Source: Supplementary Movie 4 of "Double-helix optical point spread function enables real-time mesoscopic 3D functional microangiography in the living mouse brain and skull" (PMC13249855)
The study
The authors place a double-helix phase mask in the detection path of a fluorescence microscope, so that each point emitter appears as two lobes whose angle encodes depth. They use it to map vessels and follow blood flow in healthy mice and in mice carrying a brain tumour.

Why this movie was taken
It is part of the glioma work. Human U87-MG glioblastoma cells were injected into the right hemisphere of athymic nude (Foxn1nu) mice. Five weeks later the skull was thinned, red blood cells stained with the membrane dye DiD were injected intravenously, and the cortex was recorded in widefield at 100 Hz under anaesthesia. This single panel shows a region on the tumour-bearing side. The grey vessel picture appears to be a map reconstructed from the recording, with coloured dots apparently marking tracked labelled cells; the colour key is not given. The printed clock runs from 0 to 1050 ms. Scale bar 100 µm.

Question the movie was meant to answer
How do individual labelled red blood cells move through vessels on the tumour-bearing side, along which paths and in which directions?

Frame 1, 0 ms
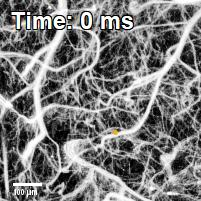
The cortical circulation on the tumour-bearing side is carrying red blood cells through a branching network, and one tracked cell now marks a single point in that traffic. Normally, pial arteries feed penetrating arterioles, which supply a dense capillary mesh where oxygen is exchanged, and venules then gather the blood into surface veins. Here trunks roughly 20–30 µm wide give off tapering branches above a fine meshwork. Some thick segments end bluntly, probably where vessels dive into the cortex.

Because only some red cells carry DiD in their membranes, each can be followed as a tracer of red-cell flow; plasma is unlabelled and, in other small vessels, travels somewhat slower on average. The map probably sums many such passages, so it shows perfused paths, and its dark gaps may be places few labelled cells crossed rather than tissue without vessels. In other work, gliomas make vessels tortuous, dilated and unevenly perfused; the curved and looping segments here could fit that, but healthy pial vessels also bend, and no tumour margin is marked.

At 0 ms the marked cell lies in the lower bend of a long trunk, near where it narrows and branches. One position gives no direction, so artery and vein cannot yet be told apart: movement toward the branches would suggest an arteriole, movement toward the wider trunk a venule.

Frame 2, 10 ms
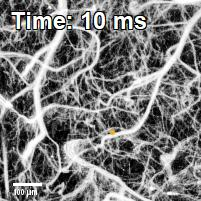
The marked red cell has begun to move, shifting about 10 µm in 10 ms toward the narrowing, branching end of the trunk. That is roughly 1 mm/s in projection, and any movement in depth would add to it. The direction tentatively favours an arteriole delivering blood to finer branches, but one step this short could still include localisation error.

The speed is less typical of an arteriole: in healthy mouse cortex, surface arterioles of this calibre usually carry cells at several millimetres per second, whereas about 1 mm/s is closer to small venules or fast capillaries. The cell now lies at the trunk's upper margin. Wall drag slows the outer layers of flow, so it may be travelling near the endothelium, or it may be in a thinner vessel overlapping the trunk at another depth. Slowed tumour perfusion is also possible, but one cell cannot show it. The next positions should show whether it follows the trunk's bend or leaves it.

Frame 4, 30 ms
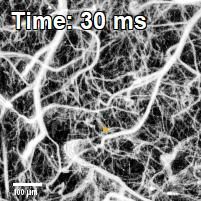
The tracked red cell is following a finer vessel that diverges from the trunk: where the trunk hooks away toward its branches, the cell keeps straight on and ends about 20 µm from the trunk's axis, among thin perfused paths. It covers about 12 µm in each 10 ms step, so the motion is steady at roughly 1.2 mm/s in projection, and the consistent direction makes localisation error an unlikely explanation for the first step.

This weakens my earlier arteriole reading, because the cell may never have been in the trunk and so cannot show which way the trunk flows. It probably ran in a thin vessel lying over or under the trunk, since its speed did not change as it drew away. Entry into a side branch is still possible. The speed would suit a fast capillary or small microvessel in healthy cortex, so it does not by itself indicate tumour-impaired perfusion.

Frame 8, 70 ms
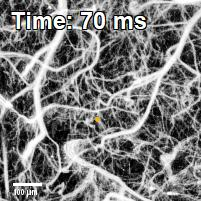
The tracked red cell is travelling through a microvessel in the cortical meshwork without stalling, now well clear of the trunk. It covers about 45 µm in 40 ms, still close to 1.1 mm/s in projection; the 8–14 µm differences between steps are probably mostly localisation error. Its path turns away from the trunk's lower end and heads toward the slender transverse vessel that connects with the large trunk across the field, ending about 30 µm short of it.

A gradual turn at nearly constant speed suggests one continuous, curved vessel of similar calibre, perhaps a fast capillary or small microvessel, where cells commonly travel in single file. Any slope in depth would make the true speed higher. The cell may be draining into the transverse vessel, which would suggest a venule, or it may pass above or below it. Entering that vessel and following it would favour a connection; crossing straight over would favour separate depths.

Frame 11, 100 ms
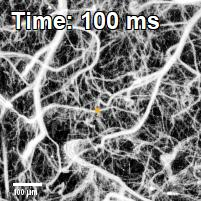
The tracked red cell has reached the slender transverse vessel, so its microvessel either joins it here or passes it at another depth. It covers about 33 µm in 30 ms, again near 1.1 mm/s in projection, and meets the vessel almost at a right angle. The vessel dips slightly toward the incoming path at this point, as a junction might, but overlap in the projected map could look the same. The cell has not yet turned along the vessel, so drainage into a venule remains a guess.

The steps run roughly 8, 13 and 12 µm, a short one followed by longer ones with no lasting slowdown; localisation error or a change in slope could explain this. The track now spans only about 100 ms, probably less than one full heartbeat in an anaesthetised mouse, without a clear swing in speed. That does not identify the vessel type: in anaesthetised mouse cortex, flow was strongly pulsatile in venules as well as arterioles (PMC9191662), so one short, noisy track cannot separate arterial from venous flow by its steadiness.

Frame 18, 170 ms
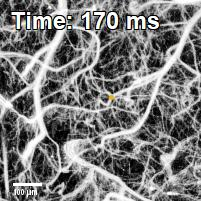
The red cell has crossed the transverse vessel and is passing through a small hooked microvessel into the tapered end of the branch leading to the large trunk. Crossing without turning suggests the two vessels lie at different depths, so my guess that it drained into the transverse vessel now looks wrong. The cell then doubles back through a U-shaped bend that matches a perfused loop in the map, which makes a continuous vessel more likely than a chance overlap.

Moving from finer into wider vessel favours venous drainage; following the branch to the trunk would strengthen this. The projected motion is uneven: a step of about 6 µm just after the crossing, one of 18 µm, then only 6–8 µm per 10 ms as the cell turns at the top of the hook, and 19 and 26 µm as it swings through the lower bend, ending near 2.6 mm/s. Over the whole 70 ms it averages about 1.3 mm/s, so it is not stalling. The short steps at the turn are probably vertical travel through the hook or straight steps cutting a corner; merging side flows or a levelling vessel could explain the faster exit. The tight loop fits glioma tortuosity, though healthy microvessels also bend like this.

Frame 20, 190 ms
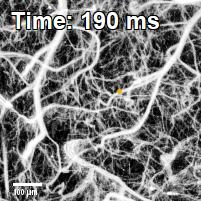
The red cell is leaving the fine loop and entering the branch that leads to the large trunk, so venous drainage is now the better-supported reading. It passes the point where several thin perfused vessels converge on the branch's tapered end, then continues toward the wider segment. Cells moving from converging fine vessels into a widening one is the pattern of a collecting venule; an arteriole would carry cells the opposite way. The trunk still lies about 160 µm ahead, so the connection is not yet proven.

The cell covers about 16 and then 21 µm per 10 ms, or 1.6–2.1 mm/s in projection. The 2.6 mm/s peak was therefore not sustained, and probably included localisation error or a brief change in slope. The cell still moves faster than its earlier 1.1 mm/s. Side vessels may add flow where they converge, but less vertical travel could give the same rise. Nothing here shows stalling or tumour-specific slowing.

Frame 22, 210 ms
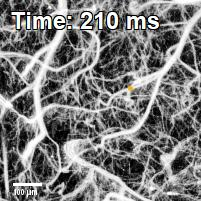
The red cell has reached the mouth of the wide branch, where a short side vessel from a small tangle of microvessels also appears to join, so blood is probably converging here on its way to the trunk. My last note put the cell inside this branch slightly early: it was still in the slender feeding vessel, which the map shows running unbroken to the cell's present position.

The cell covers about 17 and then 22 µm per 10 ms, roughly 1.7–2.2 mm/s in projection. This resembles the previous interval, so the faster phase is lasting, although the difference between the two steps is within likely localisation error. If the cell keeps this speed as the vessel roughly doubles in width, other tributaries must supply the extra volume, as in a collecting venule. The trunk is still about 120 µm away, so drainage into it remains unproven.

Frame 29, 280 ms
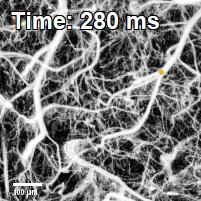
The red cell has run the length of the wide branch and reached its junction with the large trunk, so this branch very probably is a collecting venule emptying into a larger vein. The last step swings from the branch's axis toward the trunk's wider end, as expected if the cell is joining the trunk's flow rather than crossing at another depth. One turning step is not conclusive; following the trunk further would be.

The cell covers about 120 µm in 70 ms, averaging 1.7 mm/s in projection, but unevenly: near 2 mm/s at the mouth, about 1.2–1.4 mm/s midway, then 1.8 and 2.5 mm/s at the confluence. The dip may reflect the wider lumen, or slower flow near the wall, since the cell keeps toward one margin of the branch. Faster trunk flow may then be pulling it along, though localisation error or slope could contribute. It never stalls, so drainage along this path is working despite the tumour-bearing setting.

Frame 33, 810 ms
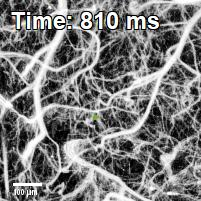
A second labelled red cell is probably now passing through the fine meshwork just beside the slender transverse vessel. Its track has a different marker and begins at 780 ms, about 290 µm from where the first track ended. The clock skips the half second between, so this gap says nothing about whether flow stopped. The first cell was not seen travelling along the trunk, so its drainage there still rests on one turning step.

The new cell moves obliquely away from the transverse vessel, covering about 22 µm in 30 ms, or 0.7 mm/s in projection. That suits a capillary. The steps shrink from roughly 13 to 6 µm, but the irregular marker makes each position uncertain; descent into the cortex could also shorten them.

It is closing on the line the first cell took toward this vessel, now only about 9 µm from it, yet it is moving away from the vessel instead of toward it. It may be leaving the transverse vessel, which would favour arteriolar supply, or using another capillary at a different depth; or it may be entering the first cell's microvessel while flow there runs the opposite way. Whether it stays on that line will separate a brief crossing from a shared path.

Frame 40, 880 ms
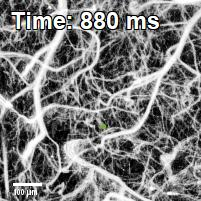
The second red cell is running back along nearly the same path the first cell took, in the opposite direction, so the two show counter-propagating flow in projection. From 820 ms its track stays within about 8 µm of the first cell's earlier path, and both follow the same thin perfused strand between the transverse vessel and the long trunk. It covers about 42 µm in 70 ms, or 0.6 mm/s in projection, roughly half the first cell's speed here and typical of a cortical capillary. Steps of roughly 4–9 µm per 10 ms show no trend, so the slowing I noted at 810 ms was probably mostly localisation error.

Flow in one capillary may have reversed between the two passages, roughly 0.8 s apart. A vessel bridging two points of nearly equal pressure could flip with a small pressure change; some healthy cortical capillaries do occasionally reverse (PMC9191662), so reversal alone would not prove a glioma effect. Alternatively, two capillaries lie one above the other and carry flow in opposite directions. The flat projection cannot separate these, although so close a match favours a shared vessel over a chance crossing.

The cell ends about 30 µm from the trunk's edge. Joining the trunk would suggest drainage into a vein.

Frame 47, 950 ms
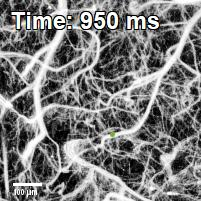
The second red cell has reached the lower end of the long trunk and is probably starting to drain along it, which strengthens the view that this trunk is a vein. It follows the first cell's strand in reverse until about 910 ms, then the two paths part: this cell drops to the trunk's narrow end, 12–15 µm from the first cell's more gently curved route, and in the final step turns along the trunk toward its wider end. The first cell also turned that way where it met the trunk higher up.

The cell covers about 4–8 µm per 10 ms at first, then roughly 9 and 13 µm in the last two steps, or 0.9–1.3 mm/s in projection. Modest acceleration would fit a capillary's outflow merging with faster venous flow, but localisation error or a shallower slope could also explain it.

My arteriole suggestion at 10 ms now looks doubtful, since this cell moves along the trunk's margin against the first cell's direction. The first cell may have begun in a separate vessel overlapping the trunk, for example one of the thin strands curving beside it, with only the strand beyond shared. One turning step cannot exclude overlap here too. Several more steps along the trunk would make drainage convincing.

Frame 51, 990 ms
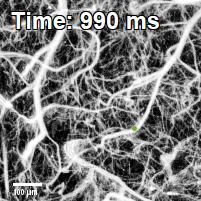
The second red cell is now draining along the long trunk, which makes a vein the best reading of this vessel. It keeps to the trunk's path for four consecutive steps, from the narrow end into the start of the bend and toward the wider end; chance overlap with another vessel would rarely match it for so long. This opposes the first cell's motion at 0–10 ms, although the two cells pass within about 5–9 µm of each other's positions here. The first cell touched only the trunk's margin before curving away, so it probably ran in a thin vessel overlapping the trunk. A brief reversal in the trunk itself would need a much larger pressure change than in a capillary and is less likely, but projection alone does not exclude it.

The cell covers about 77 µm in 40 ms, averaging 1.9 mm/s in projection, with steps rising from roughly 13 to 19 and then 22–24 µm. This acceleration probably reflects leaving slow capillary outflow, or near-wall layers, for the faster venous stream, with side vessels adding volume; a shallower slope could contribute. Its speed now resembles the first cell's in the collecting branch, so both routes appear to drain without stalling.

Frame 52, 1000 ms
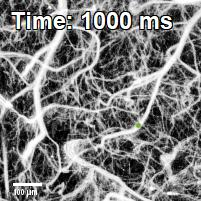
The second red cell is rounding the bend of the long trunk, still heading toward its wider end, so it now adds a fifth consecutive step consistent with venous drainage. A vessel merely crossing the trunk would more likely have carried the cell straight on, whereas its heading has turned more steeply, as the trunk does.

The cell covers about 17 µm in 10 ms, or 1.7 mm/s in projection, a little below the previous 22–24 µm steps. It lies toward the inner margin of the bend, where wall drag could slow it slightly, but a difference this small could equally be localisation error, and a step measured as a straight line also cuts the corner a little. The acceleration I described at 990 ms has therefore not continued in this step; the cell has probably reached the speed of the local venous stream. Nothing here suggests obstruction, and the confluence with the first cell's branch still lies roughly 190 µm ahead.

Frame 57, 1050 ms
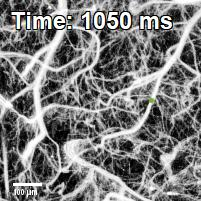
The second red cell keeps draining up the long trunk toward the junction where the first cell's branch arrives, bringing it to ten consecutive steps along this vessel. A vessel at another depth is now a very unlikely explanation, and flow from capillary mesh through a narrow end into a widening trunk is best read as a vein.

The cell covers about 100 µm in 50 ms, near 2 mm/s in projection. Steps rise from roughly 16 to 23–24 µm as it leaves the bend, then ease to 18–19 µm. Drifting between slower near-wall and faster central flow could do this, but so could localisation error. The slight slowing at 1000 ms was therefore brief.

The clock ends with the cell about 95 µm short of the confluence, so the two routes are not seen to merge, although their directions agree. Neither cell stalls, but two tracks cannot show whether the glioma alters perfusion here.

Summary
Two labelled red cells travel in opposite directions along nearly the same fine path on the tumour-bearing side, and both later head toward one trunk, best read as a vein. Sparse DiD-labelled cells act as flow tracers over a map of perfused paths.

From 0 to 100 ms, the first cell moves at about 1.1 mm/s in projection from beside the trunk's lower bend to the slender transverse vessel. It crosses that vessel, rounds a tight loop by 170 ms, and reaches the mouth of a wider branch at 210 ms. It averages about 1.7 mm/s along the branch and meets the trunk by 280 ms.

The clock then skips to 780 ms. A second cell joins the first cell's strand at 820 ms and runs back along it at about 0.6 mm/s until about 910 ms. It reaches the trunk's narrow end by 950 ms and follows the trunk at about 2 mm/s until 1050 ms. Neither cell stalls. Both speed up toward wider vessels, probably because converging tributaries add flow, although slope in depth could contribute.

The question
The movie answers this for two cells, and its published title, counter-propagating red-cell flow in tumour vasculature, matches their tracks. The 40–80 ms and 820–910 ms positions show the shared strand: over about 65 µm the second track stays on average 4 µm from the first, with nearly opposite heading. The cells then leave by different routes. The first passes the loop and branch and makes one turn into the trunk at 280 ms; the second follows the trunk for ten consecutive steps from 950 to 1050 ms, making venous drainage convincing. It stops about 95 µm short of the confluence, so the routes are not seen to merge. With no depth key, marked tumour margin or control, the movie does not settle whether the strand is one vessel or two, nor whether the glioma is the cause.

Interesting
First, the opposite flow along one strand could be a reversal within a single capillary, or two capillaries stacked in depth. The close match makes a shared vessel plausible; my confidence is moderate. Some capillaries in healthy mouse cortex occasionally reverse (PMC9191662), while glioblastoma vessels are described as disorganised with intermittent flow (PMC8636015), so either setting could produce it. Comparing the two tracks' depths would separate the explanations; repeated tracks or two-photon line scans, in tumour-bearing and sham mice, would show how often flow flips.

Second, the first cell speeds up from about 1.1 to 1.6–2.2 mm/s around the loop and converging vessels, by 190–210 ms. Tributary inflow could explain this; my confidence is moderate, because a shallower slope would look similar. Three-dimensional speeds and lumen diameters, pooled over many cells, would test whether flow adds up at each junction.

Third, the tight loop still carries flow without stalling, although the cell's projected speed drops to about 0.6–0.8 mm/s at its first turn. It could be a tumour-remodelled drainage vessel or ordinary cortical anatomy; I have low confidence in a tumour origin. Imaging the same loop before and after implantation, with sham controls and tumour-cell labelling, would test this.

